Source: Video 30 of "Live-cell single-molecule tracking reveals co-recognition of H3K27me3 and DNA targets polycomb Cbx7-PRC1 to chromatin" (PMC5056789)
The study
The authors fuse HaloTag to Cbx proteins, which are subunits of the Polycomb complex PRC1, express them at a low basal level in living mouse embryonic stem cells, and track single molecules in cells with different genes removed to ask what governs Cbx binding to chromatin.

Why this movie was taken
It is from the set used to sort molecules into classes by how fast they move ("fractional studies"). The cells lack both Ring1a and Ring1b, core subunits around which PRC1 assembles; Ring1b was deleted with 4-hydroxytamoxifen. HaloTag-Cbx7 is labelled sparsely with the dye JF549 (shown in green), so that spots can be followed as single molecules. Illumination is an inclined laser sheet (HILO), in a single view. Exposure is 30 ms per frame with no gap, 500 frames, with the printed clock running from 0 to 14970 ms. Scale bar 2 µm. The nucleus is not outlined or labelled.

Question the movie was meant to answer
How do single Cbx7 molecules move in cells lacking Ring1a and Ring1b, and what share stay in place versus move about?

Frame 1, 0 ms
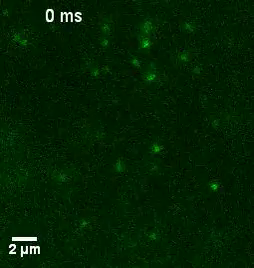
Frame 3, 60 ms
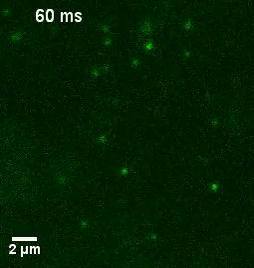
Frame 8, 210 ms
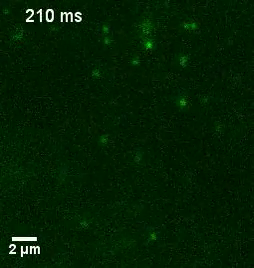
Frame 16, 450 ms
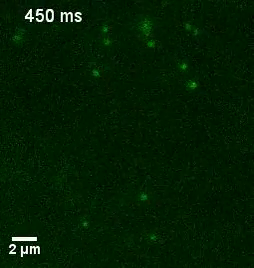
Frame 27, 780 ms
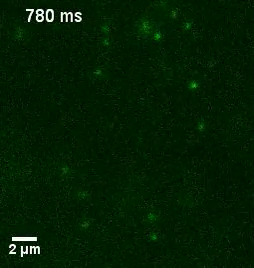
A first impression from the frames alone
The same upper-right site appears to be occupied twice, about 2.5 s apart. A molecule sits here from 0 to about 840 ms. No clear compact molecule is visible there in the sheets from 1260 to 2940 ms. The roughly 6 s holder of about 3540-9510 ms then lies within about 0.1-0.2 µm of the first position, judged by eye. The notes treat the second occupant as a newcomer and never link the two. Inference: with so few visible molecules, a chance return this precise to a long-holding place is unlikely. A Polycomb target or H3K27me3-rich patch could recapture Cbx7 without Ring1. One molecule with a long dye dark state, or one that left and re-entered focus, would look the same and would make the hold even longer.

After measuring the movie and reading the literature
Two nearby Cbx7 holds, site reuse unproven
In one cell, two labelled Cbx7 spots held nearly the same upper-right place about 2.3 s apart, but the second appears to drift in from about 1 µm away and lies roughly 0.2-0.4 µm from the first, a closeness that random placement gives often in this movie, so reuse of one site is not shown.

Tests that reuse would need were not all done. There is no locus or H3K27me3 marker, no dye dark-time control, no second cell of this kind at this exposure, and no randomisation with a matched empty-gap rule. The count is one pair in one cell.

Two holders are seen. The first stays from frame 1 to 34 and vanishes in a single frame; a dimmer spot shows about 2 px away in frames 39-42. No compact molecule is seen there until after frame 100, although a smear well above noise crosses at frames 64-66. The second holder remains from about frame 119 to 318.

The sheets hid the second arrival. From frame 101 a dim spot lies about 1 µm to the left; three-frame averages follow it, without a break, into the place by frame 119. Two-frame fits lose it briefly. This argues against one fixed molecule in a long dark state. It does not exclude the first molecule wandering off and returning, since focus could explain its 1.5-fold brightness difference.

The positions are less close than they looked: 2.8 px (0.22 µm) raw and 4.8 px (0.38 µm) after correction for concurrent holders, or about 3.0-4.6 px in x against one neighbouring landmark. Some measurements oppose separate sites. The newcomer passes within about 2 px of the drift-predicted first place before settling, later shares its raw x, and a quarter of holder-pair lags wander at least 4 px over this time. A shared domain is possible; the same binding point is not shown.

Nor is such closeness rare here. Random jitter of 46 holders gives a pair within 300 nm in 60% of trials. This movie has none after correction and one raw; within 400 nm it has two against 1.7 expected. The test finds clear excess in H2A, Ring1 residence and Eed knockout movies, so it is able to detect it. Tracker breaks account for 4 of 7 sites inspected there. With an empty gap required, 3 of 5 other movies keep one pair each, including Eed-null, so H3K27me3 is not needed for a pair like this. Those counts lack a matched null.

Figure 5, its supplement and Supplementary files 1-3 pool step sizes and dwell times; no site-return analysis was seen in the text read. A 10.6 s stable residence makes a 6 s hold ordinary. The nearest opened work is Sox2 binding clusters with faster local rebinding.

Verdict: two nearby holds are real; reuse of one site is unsupported. Independent arrival is the best account, at about 0.65. Cause and binding target are untested.

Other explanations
1. Recapture by a shared Polycomb or H3K27me3-rich domain a few hundred nm wide. For: 0.22 µm raw offset, chromatin wander of this size in 26% of lags, the newcomer passing near the predicted site. Against: close pairs no commoner than random in this movie; one return with an empty gap in an Eed KO cell (3.7 px) shows H3K27me3 is not required for such a pair, though it does not show what happened here. About 0.12.
2. The same molecule left and returned. For: the trail starts dim and brightens, as on entering focus; the 64-66 smear could be a visit. Against: no track joins frame 42 to 101; brightness differs about 1.5-fold, which focus could explain. About 0.15.
3. The trail belongs to another molecule and the holder appeared in place. For: dim trail, 2-frame fits fail at 109-110, another molecule at (185-191, 15) at frames 117-120. Against: unbroken 3-frame detections with a steady rise. About 0.05.
4. One fixed molecule in a long dye dark state, or continuously dim and defocused. Against: the trail, the empty gap. Dark times were not measured. About 0.03. The short 35-38 interruption may be a blink.

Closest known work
PMC4381973 (passages opened): nearest for the idea. Sox2 binding sites cluster in living ES nuclei, with faster local rebinding inside clusters. Same: binding grouped in sub-micron places. Different: another protein, many tracks and simulations. PMC5056789 (opened, source): same movie, pooled populations and residence times, no site reuse in the parts read. PMC7873255 (one passage opened): PRC1 in mouse ES cells, on average about 0.1 RING1B per kb of enriched chromatin; does not address this pair. PMC11301680 (passages opened) and PMC7536177 (abstract only): dye photophysics as a confounder. Left as new: nothing established; only an untested idea that Cbx7 is recaptured locally without Ring1.

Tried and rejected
Continuous dim signal at the site: rejected from gap flux, apart from the 64-66 smear. Fixed dark-state molecule over the long gap: disfavoured by the trail. Significant reuse in this movie: not found. Excess close pairs in H2A, Video 32 and Eed KO: partly tracker breaks (4 of 7 inspected sites); with an empty gap required, one pair remains in each. My first version said none of these exceeds chance; that is withdrawn, because the null was not matched. Repeated frames: none. Bottom spot as drift reference: not used, it moves differently, which shows drift is not rigid and the corrected offset depends on the landmark.

